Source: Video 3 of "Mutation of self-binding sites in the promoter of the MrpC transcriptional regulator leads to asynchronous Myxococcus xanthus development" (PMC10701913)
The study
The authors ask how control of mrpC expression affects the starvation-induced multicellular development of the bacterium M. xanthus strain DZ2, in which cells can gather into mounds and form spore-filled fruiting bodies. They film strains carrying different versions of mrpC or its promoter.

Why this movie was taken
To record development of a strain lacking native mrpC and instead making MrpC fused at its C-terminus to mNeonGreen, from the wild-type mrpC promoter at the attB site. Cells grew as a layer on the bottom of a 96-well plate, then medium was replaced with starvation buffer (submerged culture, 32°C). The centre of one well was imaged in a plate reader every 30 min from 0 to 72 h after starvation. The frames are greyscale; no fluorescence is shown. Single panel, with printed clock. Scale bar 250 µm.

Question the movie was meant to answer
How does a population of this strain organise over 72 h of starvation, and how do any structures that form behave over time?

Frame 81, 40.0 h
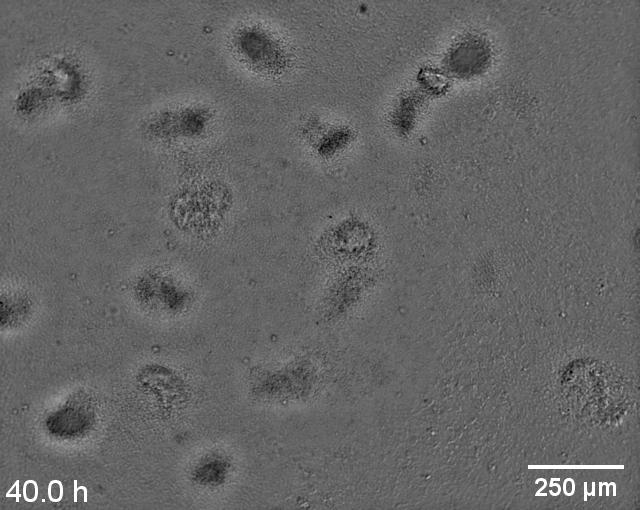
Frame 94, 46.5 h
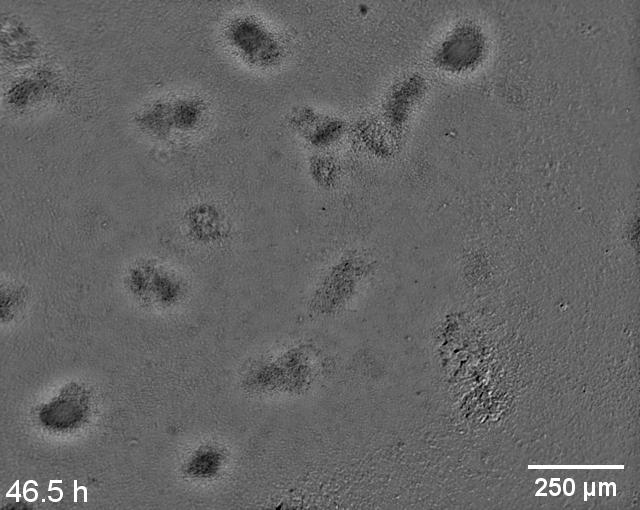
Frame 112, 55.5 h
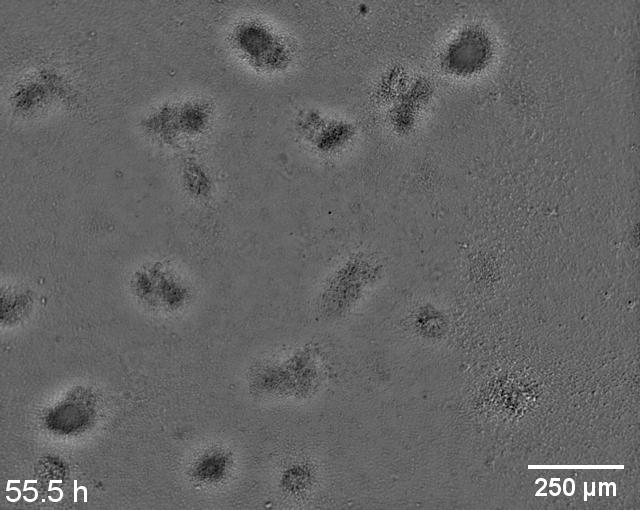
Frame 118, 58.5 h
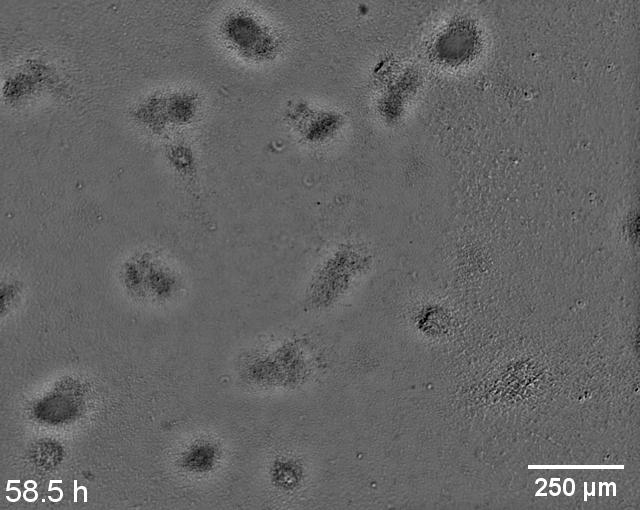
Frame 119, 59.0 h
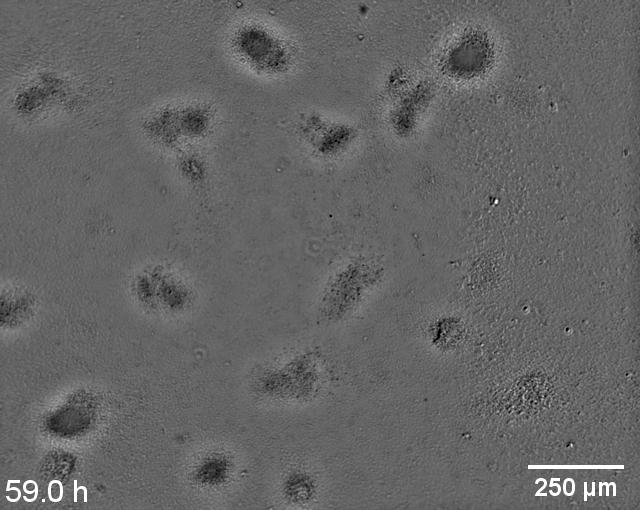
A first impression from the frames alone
A released swarm makes a long out-and-back trip and parks beside the mound it came from. Frames show this swarm leaving the upper-left mound by 37 h, reaching the left-central remnant about 43 h (roughly 350 µm from its parent by eye), then shifting back in steps from 45 h and ending about 110-120 µm from its own parent remnant, where it stays from about 59 to 72 h. The notes record the pieces but call the final target only a neighbouring remnant. Established: M. xanthus cells can follow slime trails. Inference: the swarm may retrace its own trail or be drawn to its parent; a reversal of group polarity followed by loss of motility would look the same. Its identity is less certain at 49-51 h, when it nearly dissolves.

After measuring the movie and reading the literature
Bacterial swarm goes out, returns, parks near home
One of six groups of starving Myxococcus cells seen leaving their mounds travelled to a neighbouring mound remnant, turned back along nearly the same route and left a small clump parked where it had set out; since the other five did not do this, it looks like a chance outcome of known swarm reversals and not homing.

When starved, this Myxococcus strain builds mounds, and at about 35-38 h several mounds release a cohesive group of cells and leave a dark remnant. The paper calls the groups developmental swarms. The first reader saw one swarm travel out, come back and stop near its origin.

The tests that would show why it returned (trail staining, sparse labelled cells, many tracked swarms) cannot be run on these files. What can be tested is the path, and the path is real. After registration to static remnants, a body is detected in every half-hour frame from 37 to 72 h. Its centre is 120 um from the parent remnant at 37.5 h, 354 um at 42.5 h and 114 um at 57.5 h, then moves 4 um net in 14.5 h. It turns while touching the left-central remnant. It parks 27 um from where it first stood free, and its return lies on average 18 um, at most 67 um, from its outward path.

Several measurements limit this. The body splits into two lobes at 40.5-42 h and is only a faint streak at about 49-51 h, so unlabelled cells cannot prove continuity. Its visible footprint falls from about 12,000 to about 2,800 um2; cells may have been shed, or the clump may be more compact. The parent shows no detectable gain in dark area.

Homing does not generalise. Of six swarms whose release is visible here, one returned and parked by its parent. The edge swarm lingered round its parent and faded; the central mound's swarm ended beside a foreign remnant, and a small upper-right one moved to the adjacent mound and faded; the lower-left swarm dissolved and the lower-central one dispersed. In Video_2, the one swarm followed left a fragment beside a mound it did not come from. Videos 1 and 4 show no free swarms in sampled frames.

The simplest account is collective reversal. The paper reports long runs, sharp turns and repeated reversals for promoter-mutant swarms, a similar phenotype for this strain, and rods aligned with travel; Figure 1F plots mutant tracks. An aligned group that reverses comes back over similar ground without memory (inference). Only 1.7% of random headings retrace as well, but that null cannot separate trail following from reversal, and the case was selected for returning.

Known single-cell biases toward aggregates and slowing in them might explain parking beside remnants; untested here. The turn at a remnant and the parked clump, in one swarm, are modest additions to a described behaviour. I rate it a new case of a known kind.

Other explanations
1. Retracing its own trail (slime or polysaccharide): about 12%. For: mean offset 18 um, 1.7% of random headings as close. Against: simple reversal predicts the same; early return runs up to 67 um to one side; no trail is imaged.
2. Attraction to, or slowing beside, any remnant: about 10%. For: of 4 late bodies beside remnants in this movie, 1 is by its own parent, 1 (central mound's swarm) by a foreign remnant, and 2 entered from the bottom edge with unseen origin. Against: this swarm touched and then left the left-central remnant.
3. Attraction specifically to the parent: about 3%. For: the upper-left-edge swarm lingers round its parent before fading. Against: 1 of 6 returned and parked; foreign parking in the main movie and Video_2.
4. The 53 h body is other cells, or newly shed parent cells (overlaps the above): about 10%. For: the fade to about 1,300 um2. Against: detected in each half-hour frame, steps about 30 um or less during the fade. Unlabelled cells cannot settle it.
5. Drift, focus or splice artefact: under 2%; registered, remnants static, no duplicates.

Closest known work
Nearest: PMC10701913 (source, opened). Same: developmental swarms leave a remnant and make repeated reversals; tracked in PMUT. Left as new: in 1 mNG swarm, a turn at a remnant, a return close to the exit point and a parked clump.
PMC10654071 (opened, passages): cells bias reversals toward aggregates or away from unstable ones, slow inside aggregates, and cells leaving dispersing aggregates move to neighbours. Differs: single cells in ordinary development, not a detached swarm beside a finished remnant.
PMC13484084 (opened; 2,611 characters available, no match): no swarm paths found.
PMC4880591 (abstract only, not opened): mentions proposed traffic along slime trails.

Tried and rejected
Fixed-speck registration: the darkest-pixel search jumped to other specks, so phase correlation on remnants was used; the first registration script failed on an argument error. Uptake by the parent: its dark area stays about 9,000-9,700 um2 from 41 to 59 h with no step at 48-50 h; a later decline is shared with the left-central remnant. No uptake detected, but sensitivity was not calibrated. General homing: 1 of 6 releases in the main movie, 0 of 1 followed in Video_2; these comparisons are by eye. Rotation null: cannot separate trail following from reversal.

